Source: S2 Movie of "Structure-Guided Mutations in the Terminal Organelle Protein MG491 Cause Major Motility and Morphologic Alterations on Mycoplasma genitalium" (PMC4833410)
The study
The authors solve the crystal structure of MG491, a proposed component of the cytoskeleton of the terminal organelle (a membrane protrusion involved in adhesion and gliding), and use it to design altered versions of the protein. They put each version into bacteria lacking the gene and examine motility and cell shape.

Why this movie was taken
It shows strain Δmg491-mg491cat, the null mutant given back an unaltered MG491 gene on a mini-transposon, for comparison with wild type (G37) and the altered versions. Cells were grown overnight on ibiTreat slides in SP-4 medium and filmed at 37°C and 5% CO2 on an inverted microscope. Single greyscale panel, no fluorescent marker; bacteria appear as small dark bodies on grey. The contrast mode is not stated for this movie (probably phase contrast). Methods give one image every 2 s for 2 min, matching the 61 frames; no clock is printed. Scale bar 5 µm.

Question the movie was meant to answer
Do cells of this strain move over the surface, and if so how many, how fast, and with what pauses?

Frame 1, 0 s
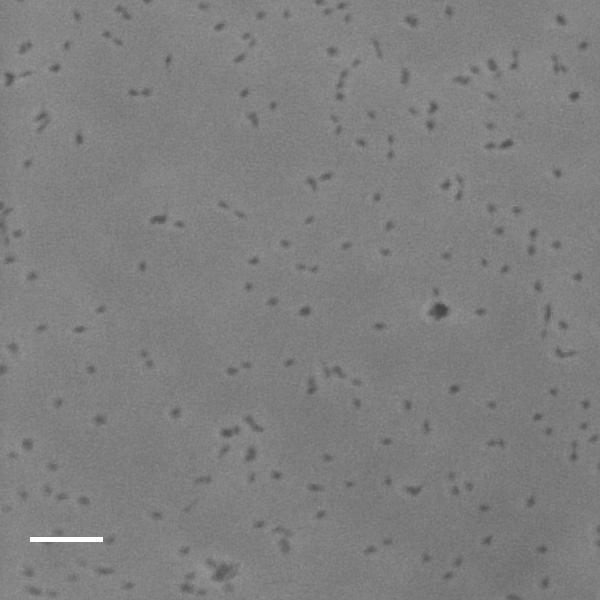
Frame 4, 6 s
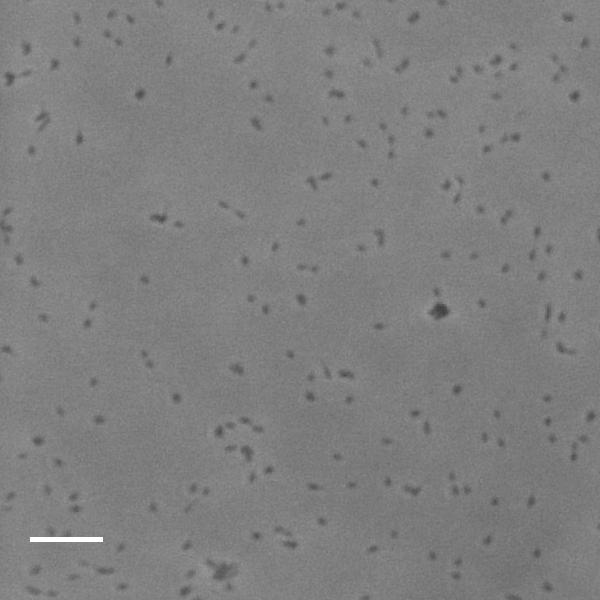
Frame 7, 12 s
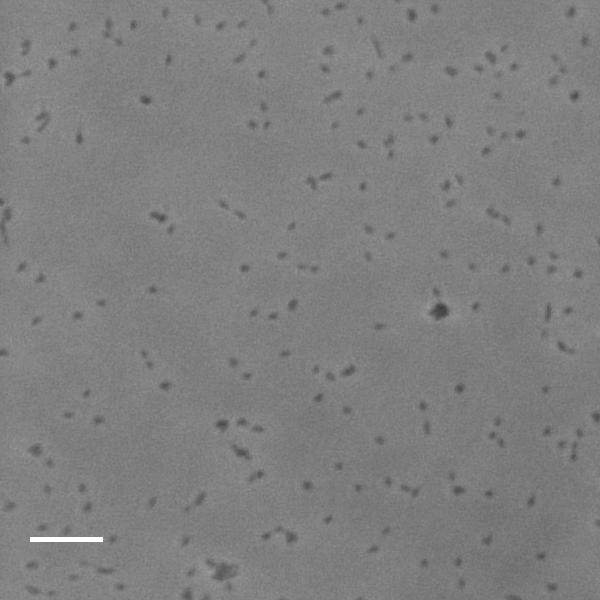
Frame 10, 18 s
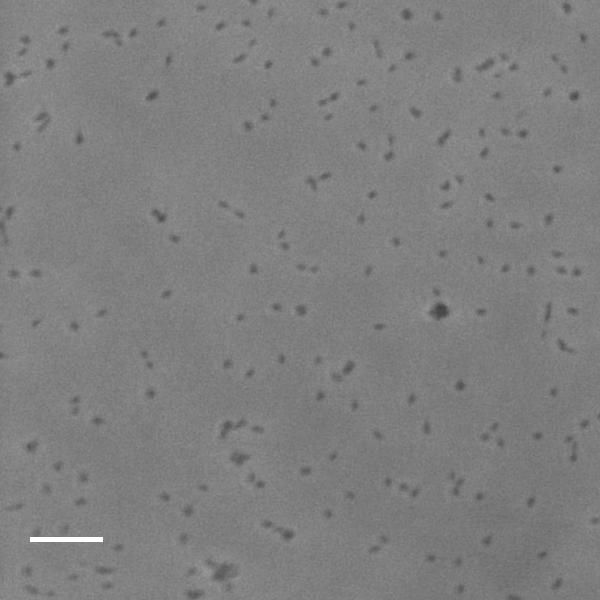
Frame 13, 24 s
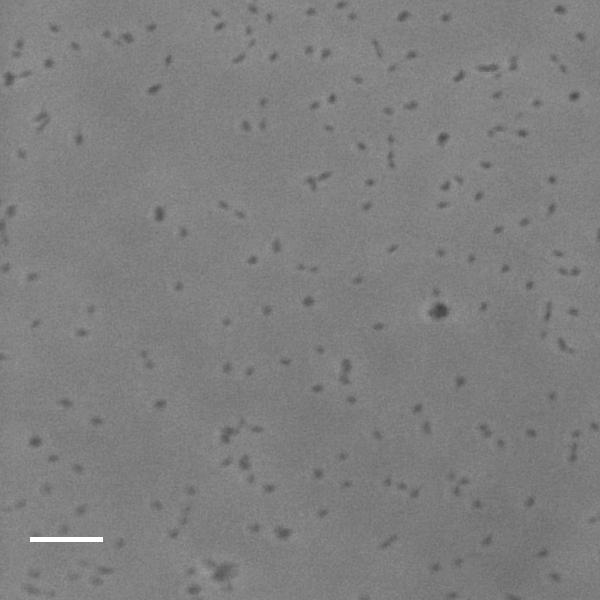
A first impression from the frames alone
A metronomic circler: about seven to eight laps round an almost stationary centre. Seen: read from the sheets, the cell returns to the same side of its circle about every 14–17 s throughout (near 0, 17, 34, 50, 64, 78, 91, 106 s), with a radius near 0.4 µm and a centre that stays within a few tenths of a micrometre. The notes report circles but not whether their centres stay put. Inference: a free glider with noisy speed and steering should let its centre wander, so so little wander means either very steady steering or a physical pivot, such as an adhesive tether at the cell pole. The regular lap would also give a sensitive readout of motor steadiness.

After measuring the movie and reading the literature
Steady circling cell looks like ordinary gliding
One bacterium runs eight tight laps around a nearly fixed centre in two minutes, but many neighbours and cells of other strains circle as steadily, and its movement can be explained by gliding on an evenly curved path, although a soft tether is not excluded.

The first reader picked one bacterium near the large clump and saw seven to eight laps around an almost still centre. Tracking confirms it: 8.2 counter-clockwise turns in 120 s on a circle of radius 0.375 µm, with no swap. After removal of stage drift its lap centres wander 0.065 µm rms. 'Metronomic' goes too far: laps shorten from about 17 to 13 s while the cell speeds up and its circle tightens.

The tests that matter come first with their limits. A tether cannot be probed directly in this movie. A free glider simulated from the cell's own short-term speed and turning usually wanders more (median 0.153 µm); 10% of runs are as steady, 18% in a smaller repeat. So free gliding is not rejected, but the cell is in the lower tail. In this movie 10 of 11 circlers fall at or below the model's median (22 of 35 over four movies), partly because steady tracks were selected, and the model understates the target's lap-time variability.

Against a special cause, the cell is not special. Forty cells here and 39 in wild type spend at least 38 s on a stationary tight circle. Among cells with at least five laps it is fifth of 15 here, and 11 of 49 over four movies are as steady, itself included. Ten of the 40 are well away from their circle at another time, so those at least are not permanently tethered; the target never leaves. A cell held at its pole should lie along the radius, but the target lies about 17° from its path, and 50 of 52 circlers lie within 45° of theirs. A rigid pivot with realistic tracking error would also give a smaller radial spread and less wander. A soft or lateral tether remains possible.

The reader's premise that noisy speed moves the centre is wrong: on a path of fixed curvature, slowing delays the lap and leaves the circle in place. Turning per step does rise with step length (r = 0.67), and simulated speed noise alone gives almost no wander. So the reader's first alternative, steady steering, fits; the second, a rigid pivot, does not.

The source paper reports speeds, motile fractions and rests; I found no path shapes in it. A review cites MG217 loss changing gliding direction; the original was not opened. Pivoting is reported for permeabilised M. mobile ghosts. What is left as new is only the lap-by-lap measurement, and a weak exploratory hint that a few of the steadiest cells lie across their paths. That the organelle's bend sets the curvature is untested here.

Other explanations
Soft, long or lateral tether in the target: about 12%. For: it never leaves its circle, matched gliders usually wander more, and in 79 circlers steadier centres go weakly with larger body offset. Against: tangential body; similar cells leave. Not excluded.
Rigid polar pivot: about 4%. Against: a pole pivot should put the body near radial, whereas it lies 17° from the tangent; radial SD 0.063 µm against a 95th percentile of 0.033, and rms wander 0.065 against a 99th percentile of 0.029, for a fixed pivot with 0.03 µm tracking error. Stationary cells give frame jitter of about 0.015 µm and residual SD 0.027–0.034 µm after drift.
Unusually steady steering in this cell beyond its neighbours: about 8%. For: 10th percentile of its null. Against: 5th of 15 in its own field; 6 of 34 as steady in the other movies.
Identity swap, repeated frames, drift, flow or Brownian spinning: about 1% together. Isolated continuous track, no near-zero frame differences, drift measured and removed, both hands present in the field (37 counter-clockwise, 16 clockwise).

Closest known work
PMC4923136 (opened at passages), the nearest: a review stating that loss of MG217, the P65 orthologue, changes M. genitalium gliding direction and that P65 may set the organelle's angle to the cell axis, citing Burgos et al. 2008, 'Deletion of the MG_217 gene modifies cell gliding behaviour by altering terminal organelle curvature'. Same: organelle geometry proposed to steer. Left as new: only the lap-by-lap centre and body-angle measurements. Burgos 2008 was not opened; that it describes circular wild-type tracks is memory, a lead only.
PMC2759538 (opened at passages): Fig 4A plots two-minute tracks of wild-type M. genitalium; figure not viewed, no circle statistics in the passages read.
PMC6068192 (opened at passages): permeabilised M. mobile ghosts rotate at a fixed position, mostly with the axis at one end of the body. A true pivot case, but in a different species, permeabilised, and with the body across rather than along the circle (inference from the axis position).
PMC7280502 and PMC11984735, opened at passages: velocities and motile fractions, no circle-centre analysis found.
PMC11940719, opened at passages: P65 structure and MG217 similarity, no paths.
PMC2045215: not in the open collection.

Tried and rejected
The first matched simulation returned no output and was rerun smaller. Using the raw turning SD (0.218 rad) as steering noise would make the target significantly too steady; not used as the test because it also contains tracking error and speed-coupled turning, but reported as evidence against. The matched null was run before drift subtraction; subtraction changed the target's rms only from 0.068 to 0.065 µm. Whole-image registration gave jumpy ±1 px shifts, so drift came from stationary cells. Selecting small-extent circlers for the null biases towards steady centres. Body angle was not corrected for motion blur (exposure unknown). Handedness (37:16 here, 30:33 wild type) not pursued.

